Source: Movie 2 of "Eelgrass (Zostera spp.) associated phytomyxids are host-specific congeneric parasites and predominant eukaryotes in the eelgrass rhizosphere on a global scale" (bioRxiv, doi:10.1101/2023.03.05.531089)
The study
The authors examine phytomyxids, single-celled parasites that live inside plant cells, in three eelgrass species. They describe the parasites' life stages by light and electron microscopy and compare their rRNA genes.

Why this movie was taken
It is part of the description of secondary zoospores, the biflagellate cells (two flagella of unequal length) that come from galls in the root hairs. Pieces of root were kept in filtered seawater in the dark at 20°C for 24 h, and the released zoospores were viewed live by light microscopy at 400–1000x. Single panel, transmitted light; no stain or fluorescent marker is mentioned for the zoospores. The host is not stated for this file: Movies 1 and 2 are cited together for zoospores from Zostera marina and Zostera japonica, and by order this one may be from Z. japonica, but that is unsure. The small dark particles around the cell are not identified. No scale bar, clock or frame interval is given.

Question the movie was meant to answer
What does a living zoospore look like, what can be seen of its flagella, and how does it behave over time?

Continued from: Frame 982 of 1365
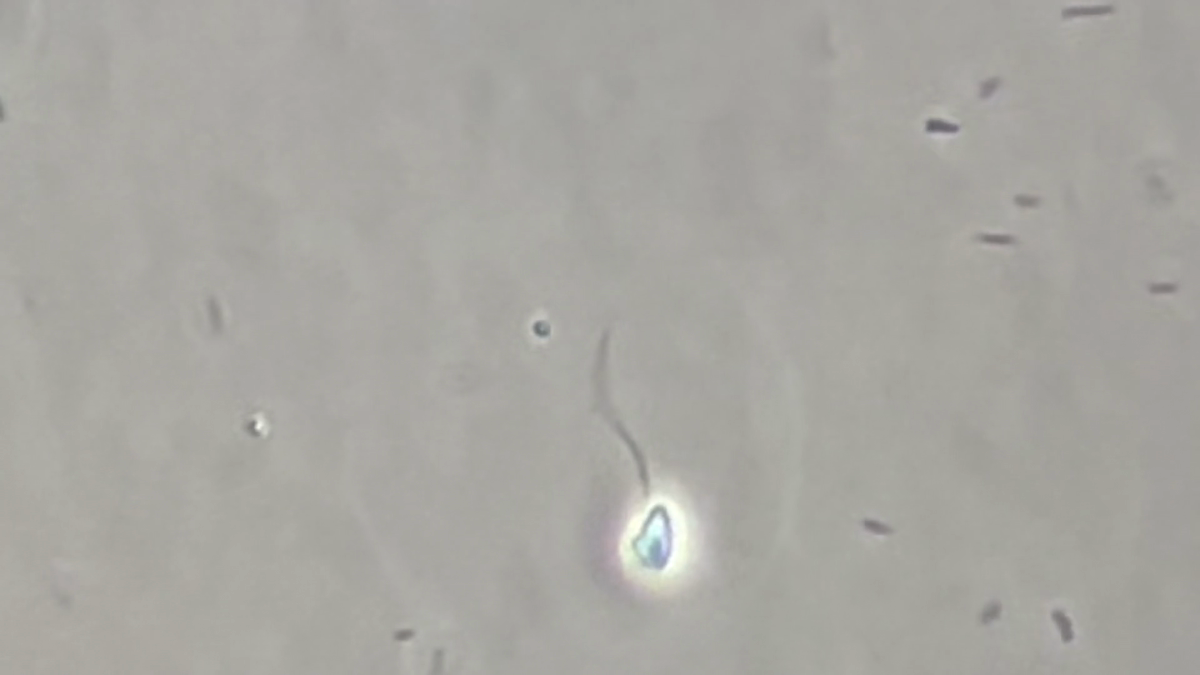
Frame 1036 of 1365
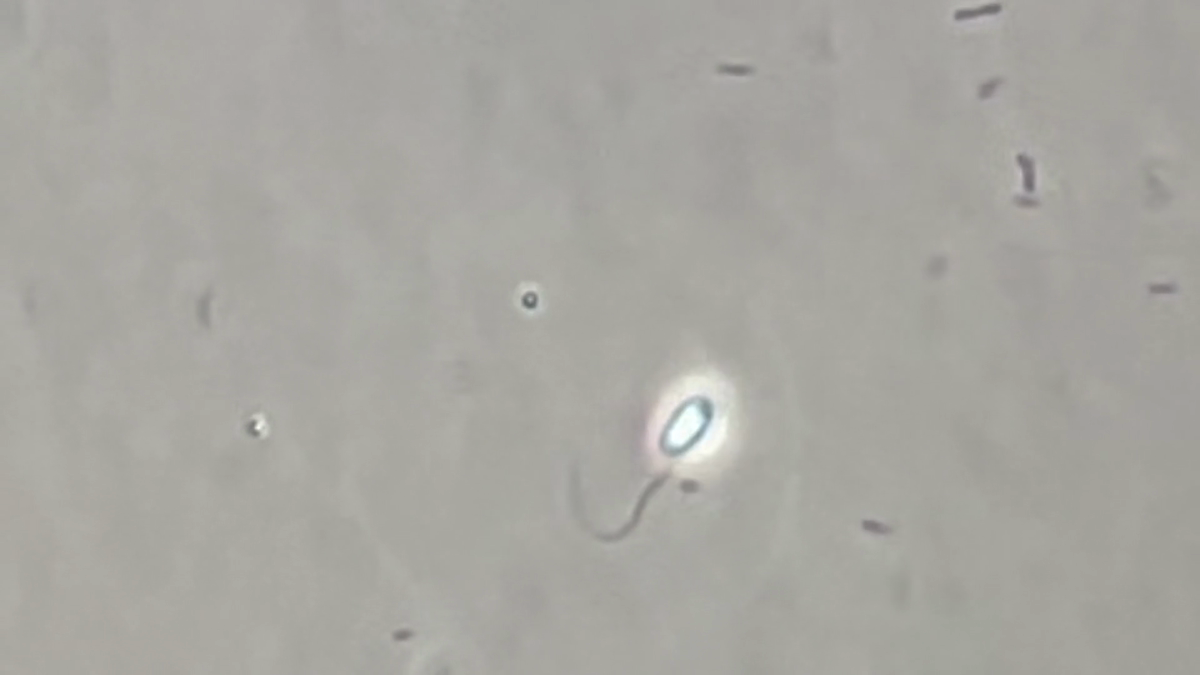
The zoospore redirects its swimming: it stops its run, turns nearly around and sets off back roughly the way it came. It first coasts less than a body length, and its flagellar pole then tips aside. While it lingers there, the long flagellum passes through a near-straight shape and shallow bends of changing hand, consistent with alternating dynein activity on opposite sides of the axoneme. The pole then whips through well over a quarter turn as the flagellum curls around it and alongside the body. The hook opens, the pole swings back slightly, and the cell covers about two body lengths in the last third of the interval.

The broad pole leads again with the flagellum behind, while a nearby rod stays put, supporting propulsion. One flagellum thus probably both steers, by deep one-sided bending, and pushes.

The flank bump is gone from the smooth outline, so rolling or focus may explain it. A dark speck beside the flagellar base looks detached, probably a bacterium rather than the short flagellum.

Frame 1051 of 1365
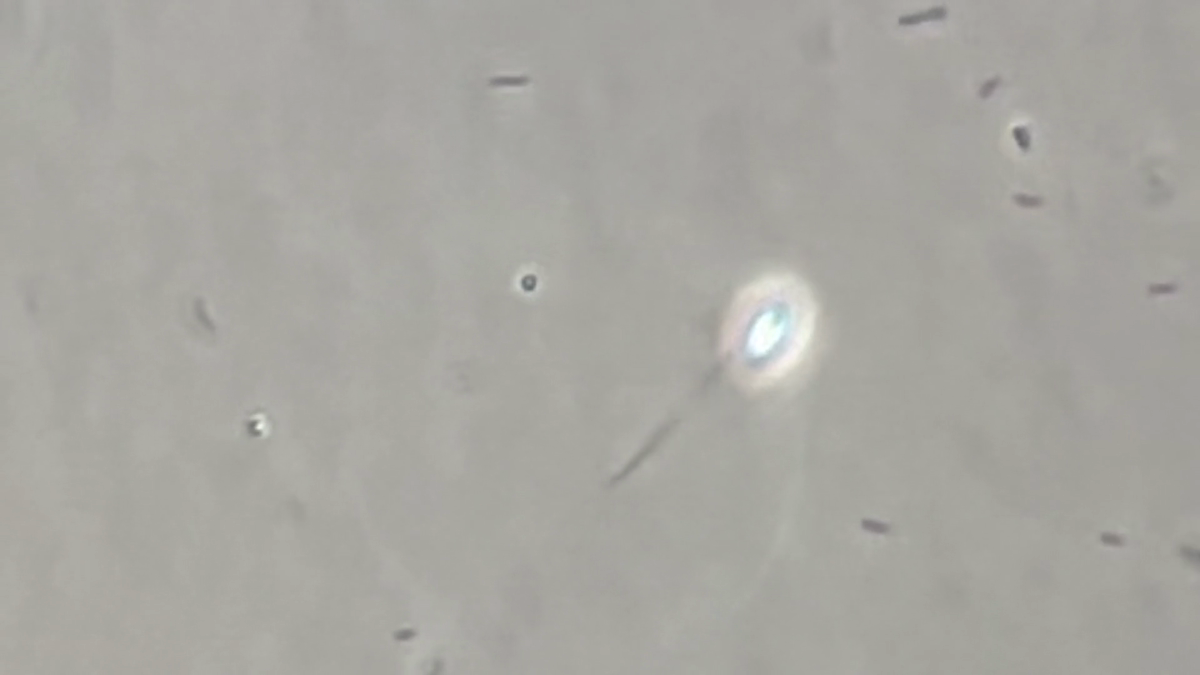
The zoospore keeps swimming on its new heading, covering about two body lengths along its own long axis without a reorienting turn. The broad pole leads and the flagellum trails, while several nearby rods stay put. Progress is quickest at first, as the curved shaft opens, then holds at a slightly slower, fairly steady pace.

The long flagellum starts with strong opposite bends, flattens to a shallow S, and ends almost straight, yet the cell keeps advancing. Straightness here therefore probably does not mean dynein is idle: the beat may have rolled to lie edge-on, or fast bends may fall between sampled moments. The body outline softens and the basal flagellum fades, so the cell is also leaving the focal plane, which fits some bending in depth. Such a small cell has almost no inertia, so the earlier "coast" was more likely weak propulsion or drift.

The speck beside the flagellar base is left behind, ruling it out as the short flagellum, which remains unresolved.

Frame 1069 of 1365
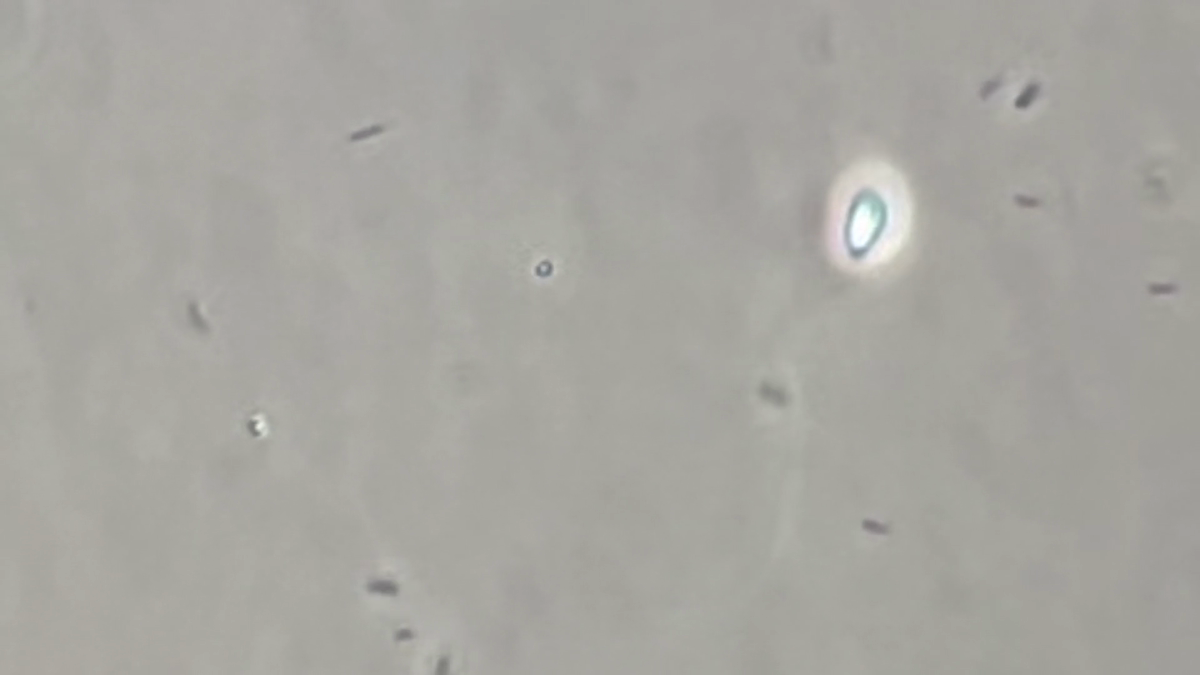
The zoospore keeps swimming, covering about two more body lengths and speeding up over the last third. The broad pole still leads, the long axis turns slightly, and several nearby rods stay put, so this remains propulsion rather than flow. No turning burst interrupts the run; the cell ends with its axis a little oblique to its path.

The long flagellum disappears even as the cell advances: its basal part fades first, then the distal shaft, leaving only doubtful traces behind the body. It is probably still driving the cell, beating out of focus or too fast to register; the quickening advance fits either, but its waveform cannot be read here. The body rim meanwhile becomes sharper, so the body and flagellum probably lie at different depths. This tempers my last note: the whole cell was not simply leaving focus.

The dark rod now behind the zoospore swam in from the side and crossed its wake, so it is probably a bacterium, not a flagellar tip. The short flagellum remains unresolved.

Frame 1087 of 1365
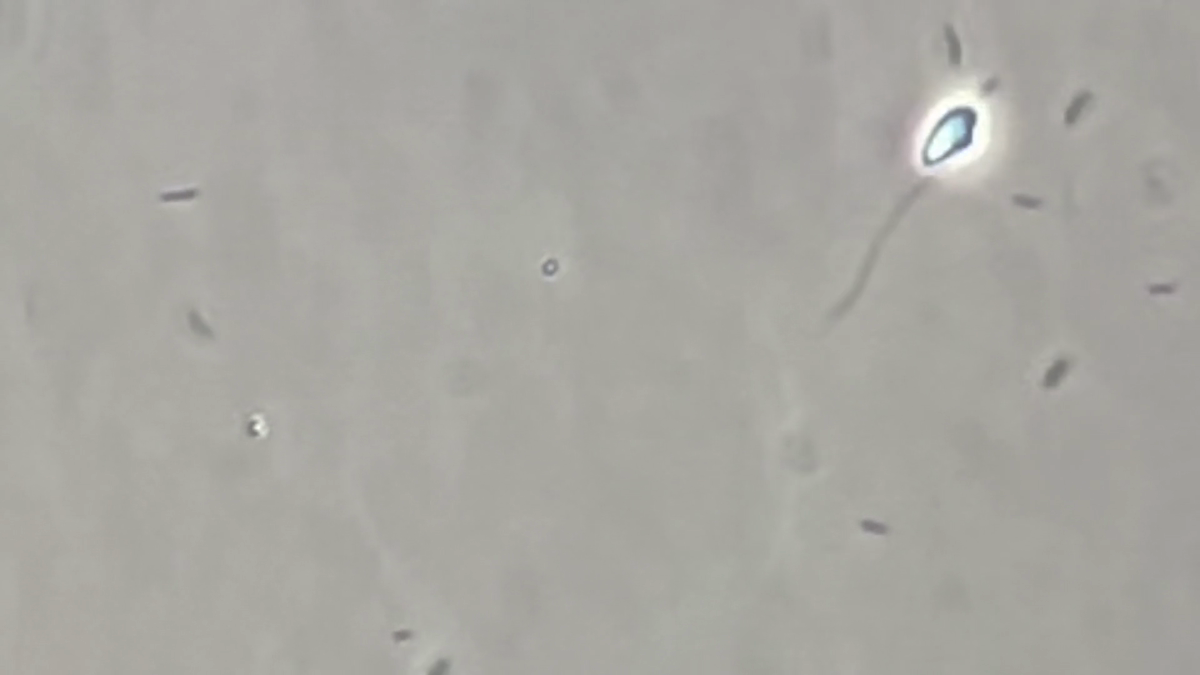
The zoospore interrupts its run with a brief course correction, then swims on along a slightly turned heading. Its flagellar pole swings aside and the body looks short and round, probably because it tips in depth; forward progress stalls while the long flagellum hooks. The curve then shifts from near the base toward the tip, leaving a straighter proximal stretch, again suggesting base-to-tip propagation of dynein-driven sliding. The cell makes its largest step as the hook opens into a shallow S, then advances more evenly with the flagellum trailing. Net travel is nearly two body lengths, broad pole first.

The flagellum's reappearance confirms that it had only been lost from view, although defocus and fast beating remain possible causes. A shoulder like the earlier flank bump returns near the broad pole, favouring a surface contour revealed by rolling or focus. The rod at the leading pole was there before the zoospore arrived, so it is not the short flagellum, which remains unresolved.

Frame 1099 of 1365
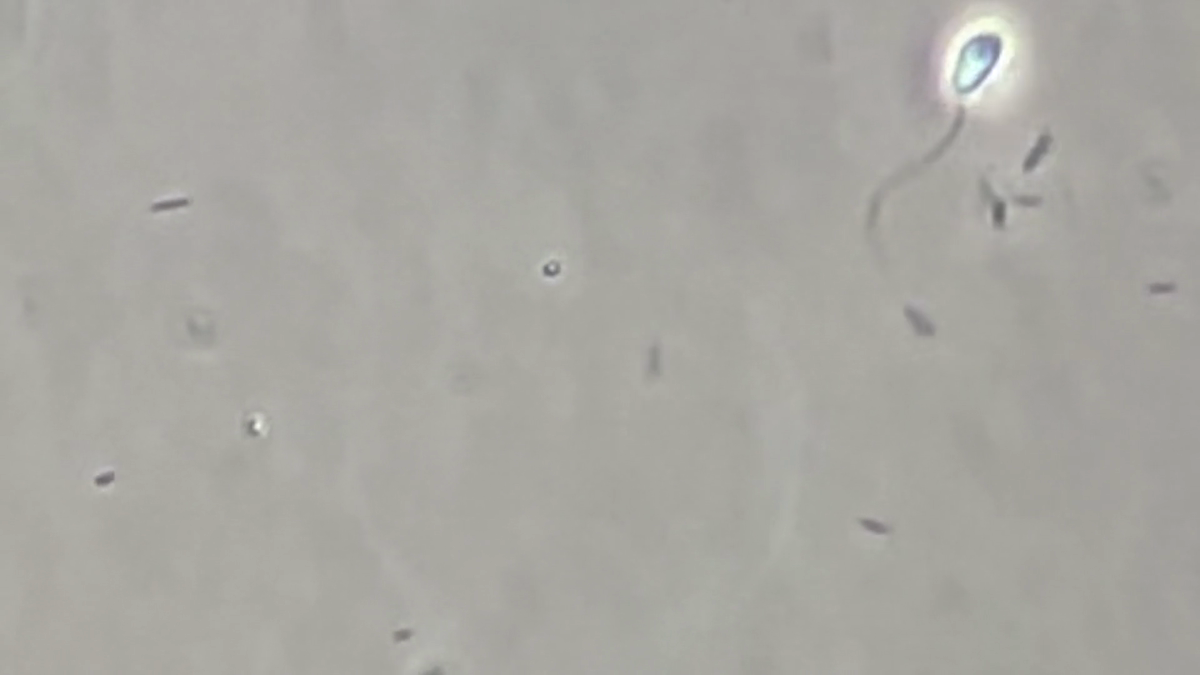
The zoospore keeps swimming, advancing about one body length with its broad pole ahead and long flagellum behind, while its path curves gently. No turning burst occurs. Several rods stay put, so propulsion still explains the travel.

The flagellum goes from a shallow S to almost straight, then bends again with opposite curves near the base and toward the tip. Dynein sliding is probably again favouring opposing doublet sets in successive stretches. The quickest advance comes as the shaft starts to bend, but progress slows again while the S deepens. Bend depth in single views therefore does not predict speed; bend travel or bending in depth probably matters too.

The body changes from shouldered to spindle-like to ovoid without losing its heading, favouring rolling about the long axis over a true shape change. A rod briefly beside the flagellar base could pass for the short flagellum, but it came from the side and is probably among the rods left behind, so it is likely a swimming bacterium. The short flagellum remains unresolved.

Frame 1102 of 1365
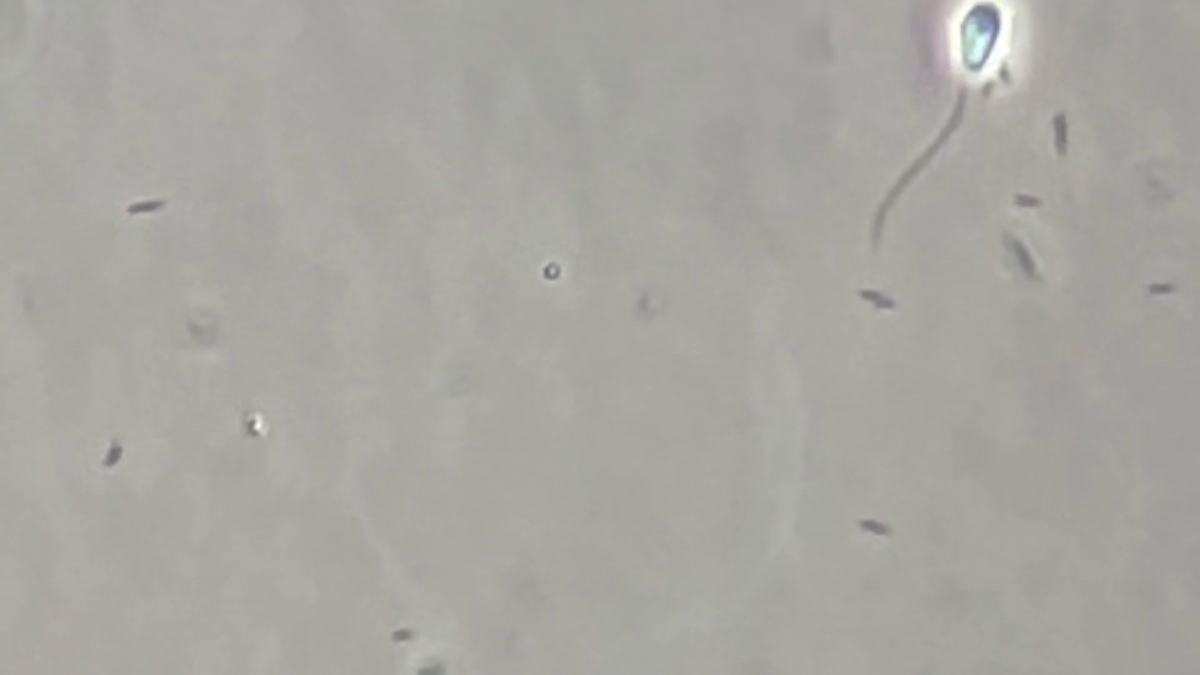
The zoospore keeps swimming, advancing a little under half a body length in only three frames, a quicker pace than its average over the previous interval. Its broad pole still leads and its long axis swings slightly into line with its path. Several nearby rods stay put while others dart in different directions, so propulsion, not flow, carries it.

As the cell advances, the long flagellum opens from a deep S to a straighter shaft, with slight opposite bends left close to the base and tip. The distal bend is probably relaxing or running off the tip as dynein sliding declines there, but the interval is too short to separate these. The speed-up again accompanies unbending.

Two small dark specks now sit beside the flagellar pole. This is a plausible place for the short flagellum, but swimming bacteria crowd here and the halo hides any junction. Whether the specks travel with the cell will be the test.

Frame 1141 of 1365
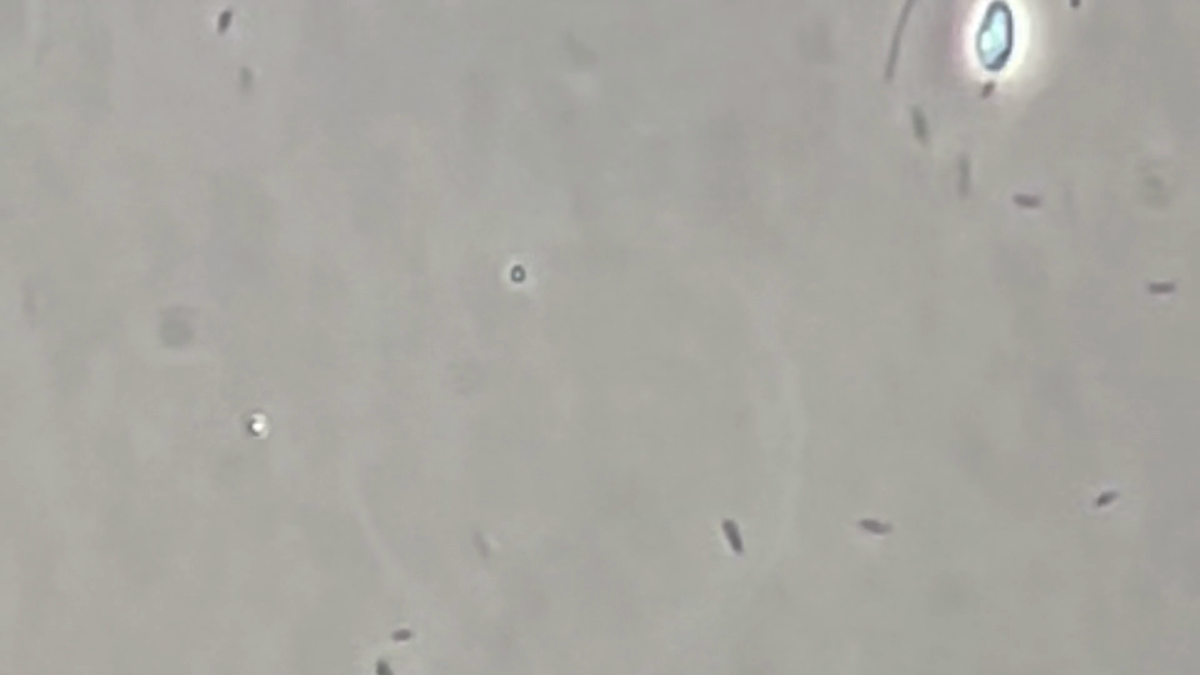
The zoospore leaves view and comes back, so the run has been interrupted, probably by another turnaround. It swims out broad pole first, with the long flagellum trailing in a shallow S and then nearly straight. While the body is hidden, the distal flagellum slows its withdrawal and lingers. The body then re-enters and ends almost where the interval began, while nearby rods hold their places.

No shaft now meets the pole facing back into the field; instead, the flagellum lies beside the body and continues out of view past its far end. The cell has therefore probably reversed its flagellar pole through a deep hook, driven by one-sided dynein sliding, as in the earlier turnaround. Simple backing up fits less well, but the turn itself is unseen.

The speck nearer the flagellum stayed put when the cell left, so it is not the short flagellum. The other was lost from view and never seen travelling with the body, so the short flagellum remains unresolved.

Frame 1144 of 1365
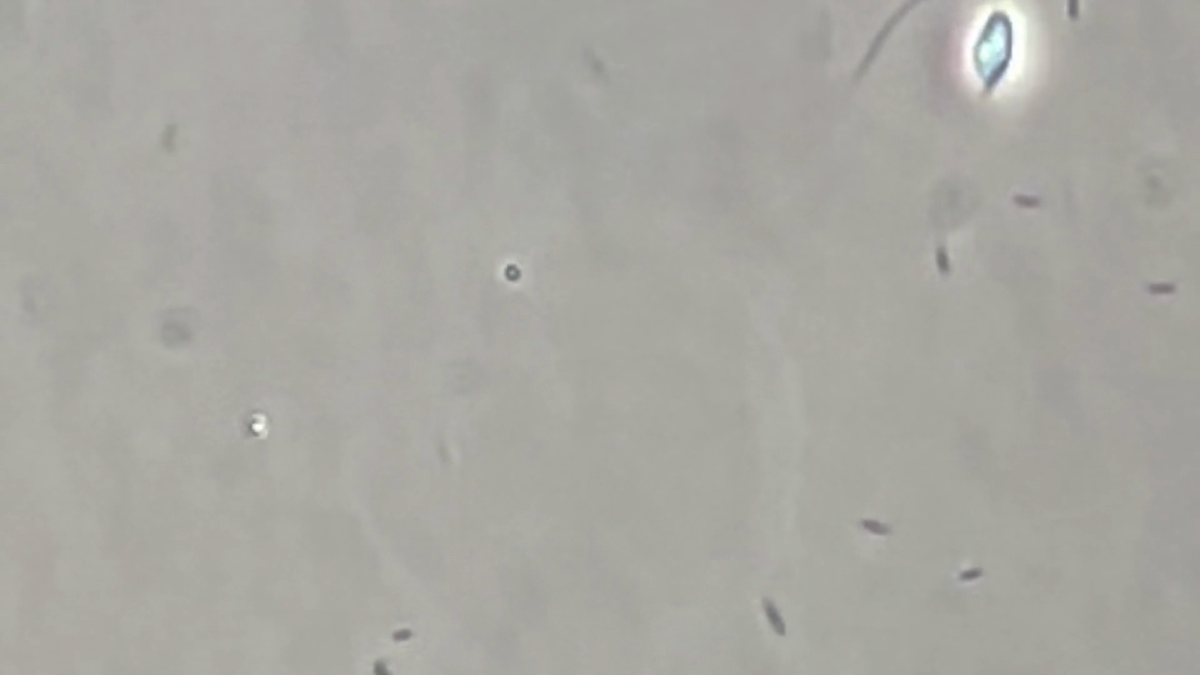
The zoospore has started its return run, probably as the hook made during the unseen turn springs open. Its body advances about a quarter of its length back into the field, leaving the far pole fully in view. Meanwhile, the distal part of the long flagellum swings away from the body and becomes more curved, with its free tip moving outward. This is what release of one-sided dynein sliding, or a switch to the opposing doublets, would produce, and it matches the unfolding after the earlier turnaround. The fixed rods hold their places, so flow does not explain the advance.

The shaft still runs out of view past the far pole, supporting a reversed cell, though its insertion remains unseen. The leading pole now looks pointed where a dark speck lay ahead of it; the speck did not move ahead with the cell, so the pole has probably reached a separate particle, and a short flagellum is not shown. Rolling could also make the body look spindle-like.

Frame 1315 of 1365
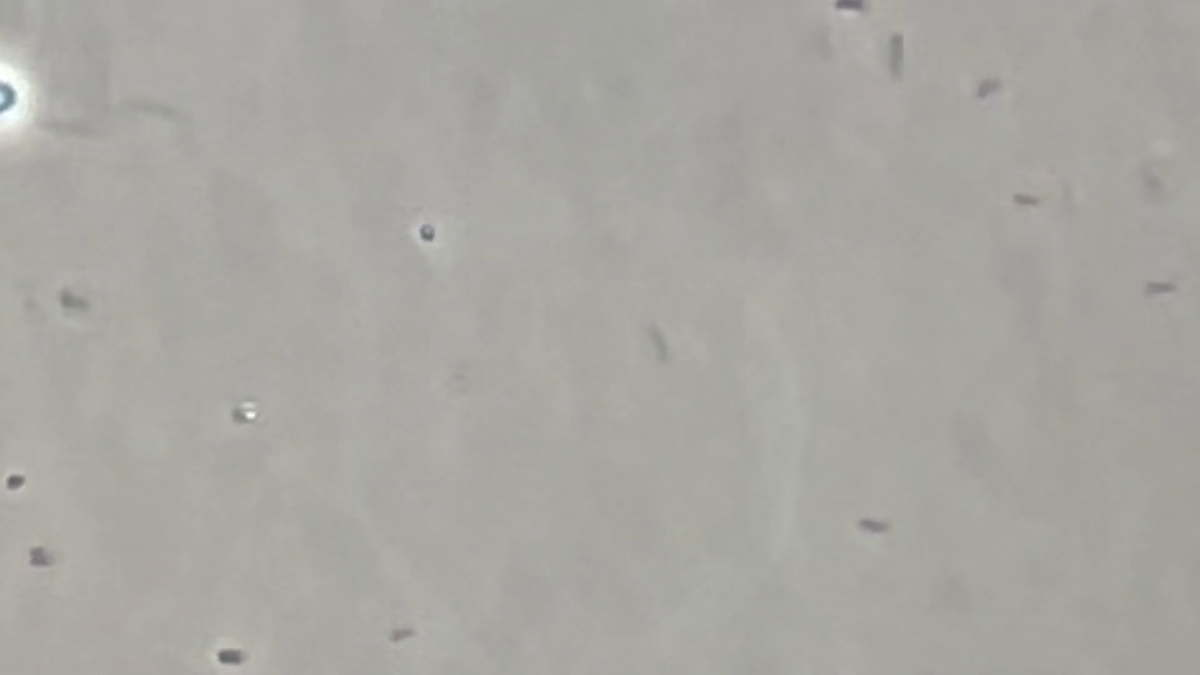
The zoospore completes its turnaround and makes its longest run, ending about 14 body lengths away and mostly out of view. At first its flagellar pole swings through about a quarter turn and the hook opens; the long flagellum then visibly extends from the trailing pole, confirming the reversal inferred earlier. Several fixed rods stay put, so this is propulsion.

The flagellum passes from a basal bend to a shallow S. At the first course change it makes a deep U near its base while the body tips abruptly, then opens and looks almost straight as the cell swims off on the new line. Progress roughly halves around a second course change: the flagellum arches, the body looks shorter and rounder, probably because it tips in depth, and the shaft is briefly lost from view. The cell then regains about its earlier pace as the flagellum trails again with shallow bends. Dynein activity probably shifts from one-sided bending that steers to alternating sides that push. Such runs broken by turns could widen a search for roots, but nothing here shows attraction to a host.

A speck at the leading end during the slowdown does not travel on with the cell, so it is probably a bacterium; the short flagellum remains unresolved.

